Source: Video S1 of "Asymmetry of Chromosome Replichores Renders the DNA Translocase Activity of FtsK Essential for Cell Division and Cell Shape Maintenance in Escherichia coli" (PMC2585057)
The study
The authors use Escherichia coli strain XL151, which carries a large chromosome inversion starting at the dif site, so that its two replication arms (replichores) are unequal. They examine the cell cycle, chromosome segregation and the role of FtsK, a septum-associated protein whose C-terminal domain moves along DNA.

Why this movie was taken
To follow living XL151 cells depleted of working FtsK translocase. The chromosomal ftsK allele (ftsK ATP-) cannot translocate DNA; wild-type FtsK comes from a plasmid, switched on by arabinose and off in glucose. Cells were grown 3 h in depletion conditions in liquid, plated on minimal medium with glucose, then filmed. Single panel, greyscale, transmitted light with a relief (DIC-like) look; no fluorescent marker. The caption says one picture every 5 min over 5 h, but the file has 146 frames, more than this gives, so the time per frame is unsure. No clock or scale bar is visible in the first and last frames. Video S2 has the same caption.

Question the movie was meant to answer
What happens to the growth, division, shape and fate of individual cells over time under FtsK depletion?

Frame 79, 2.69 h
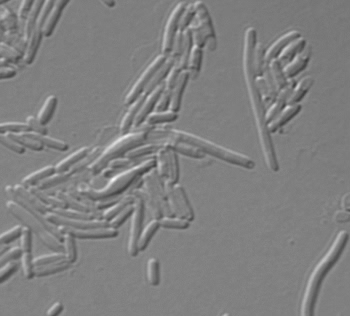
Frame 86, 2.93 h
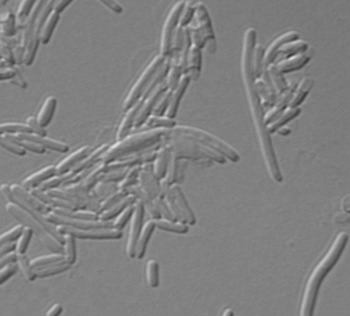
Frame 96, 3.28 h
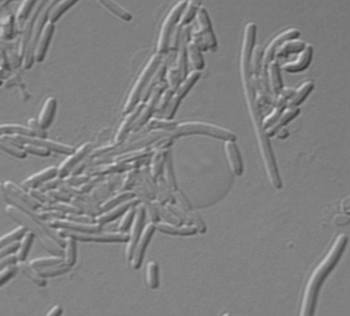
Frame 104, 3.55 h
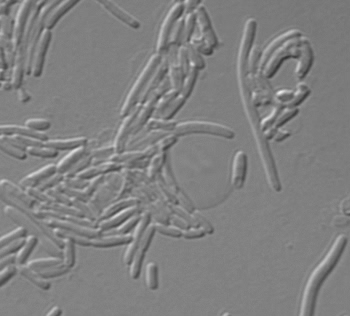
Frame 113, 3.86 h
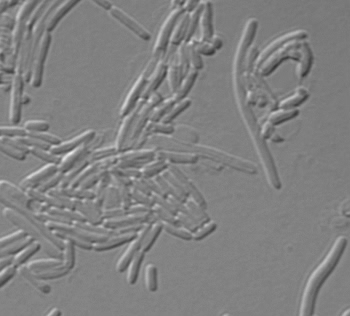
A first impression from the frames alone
The balloon may hold more envelope than one filament can supply, or may not be membrane-bound. Seen: a smooth round body grows to about five to six cell widths as the filament's inner portion loses relief, holds its size for about 0.6 h nominal, then vanishes within one step. Established: lipid bilayers stretch only a few percent in area before tearing. Inference by rough geometry: even a flat two-faced disc this wide needs the surface of a rod roughly 12-18 widths long, and a sphere needs about twice that. The collapsed inner portion looks nearer 8 widths. So either inner and outer membranes or several cells were pooled, or this is a fluid blister between pad and glass sealed at its rim. The two explanations imply quite different lysis physics.

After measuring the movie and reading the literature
Bursting filament swells a large flat pocket
In one event, a long FtsK-depleted E. coli filament developed a clear internal gap, then a flat pocket opened beside it and swelled into a large round body; the body needs more membrane than the part of the filament that collapsed, but about as much as the whole filament, so fusion of several cells is not required.

Whether this body is membrane-bound, and from which cell, cannot be settled here: there is no dye, z-stack or control movie, and there is one large balloon. The balloon itself is real.

E. coli losing FtsK translocase in this strain form internal vesicles and burst, as the source paper says. The first reader asked whether one filament could supply the membrane of the large round body.

The history is richer than described. At frames 40-50 the inner filament and the projecting arm look like one continuous filament, about 160-170 px long. From about frame 60-66 a boundary and then a clear gap appear within it, widening to about 30 px by frame 80. At 81 the gap is gone; at 82 a shallow pocket of about 634 px2 lies beside the arm. A separate S-shaped filament collapses in the same step, so the cause of the pocket is ambiguous. At 88-89 the inner part collapses and the pocket swells to about 3150 px2 by frame 92. It grows a further 32% by 106 as its rim fades, then fails at 106-107, leaving a faint arc. The arm loses contrast in that same step, 53 to 31 to 19 over three frames, as if the two were connected, though a shared mechanical cause is possible.

The reader's shortfall holds for the collapsed part: it supplies 2770-3700 px2 and a flat two-faced sac needs 6300-8300. It does not clearly hold for the whole filament, 4900-7600 px2, which overlaps the early need but not the late one. The arm also stays rod-shaped until the end, which counts against all its membrane being free.

Of five round bodies in the two movies, three fit one cell's membrane (one of these only for its visible part), one has no identifiable source, and only the main balloon exceeds its visibly collapsed source. An isolated S2 rod becoming a ring at 0.83 of its own surface shows that flat single-cell ghosts occur.

I give a herniated sac from one long filament 45%, a lysate blister 35%, pooling between cells 15%, other 5%. I began by favouring pooling and withdrew it after following the filament backwards. The paper shows giant cells with clear vesicles, and bulging, rounding and membrane separation in lysis are known. What remains is one unusually clear time course, of modest interest.

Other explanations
Fluid blister of lysate between pad and glass, edged by cells: about 35%. For: its sides follow the neighbouring cells, it grows 32% with falling rim contrast, it needs no membrane, it empties abruptly. Against: circular free rim over open pad (residual 0.14-0.3 px, f90-101), remnant arc after collapse, lasting rings from single S2 cells. None of these excludes it.
Membrane pooled from separate cells: about 15%. For: S-filament collapse at f80-82 precedes the second at f88-89; their areas sum to 5500-7300 px2. Against: the same step also has the gap of the long filament vanish; no fusion is seen; the sum is also short of 8300 at f106; 3 of 5 bodies fit a single cell.
Something else, including part of the sac lying under or over cells: about 5%. Splice or focus artefact: below 1%.

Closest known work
Nearest opened: PMC2585057 (source, passages and Fig 6): same movie, reports vesicles then sudden lysis. Left over: the time course in one filament (gap, pocket, round body, joint failure of balloon and arm) and the area budget.
PMC8372035 (opened, passages): E. coli beta-lactam bulging and lysis, modelled as a partly subtended spherical bulge with fluid membranes of fixed reference area and yield strain about 10%. Same class; no shared or pooled sac in the passages read.
PMC8289217 (opened, passages): T4/T7-infected E. coli, rod to sphere before lysis, inner and outer membranes sometimes visibly separating; different trigger.
PMC4834629 (opened, passages): P. aeruginosa rods round up in under 5-10 s, most explode within 60 s; different species and cause.
PMC10865782 and PMC12081710 (abstracts only): lambda ghosts that stay rod-shaped; saccharin-induced bulges before lysis.

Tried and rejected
My first reading, pooling of at least two cells at 55%, was withdrawn: checks show the inner part and arm as one long filament with an internal gap, which changes the budget. I also withdrew 'after cell collapse' for the S2 body at f136-137: a smaller body was there from f120 and no collapsing source was identified.
Against my reading: area depends on threshold; circle fits fail after f101 as the rod crosses the sampled sector; the S2 f67 ring is bright on both sides, so it does not show the cell-like polarity of the main rim; optical integrals are direction-dependent and often do not return to zero; arm contrast dips to 33 at f88 then recovers to about 50, so a dip alone is not lysis; inner-filament contrast also drops at f82.
A sphere of this diameter would need twice the disc area and was set aside.
Timing: textured area doubles by about frame 60, about 2 h at the nominal clock and 5 h at 5 min per frame; permissive doubling is 92-94 min. This favours the nominal clock without proving it.

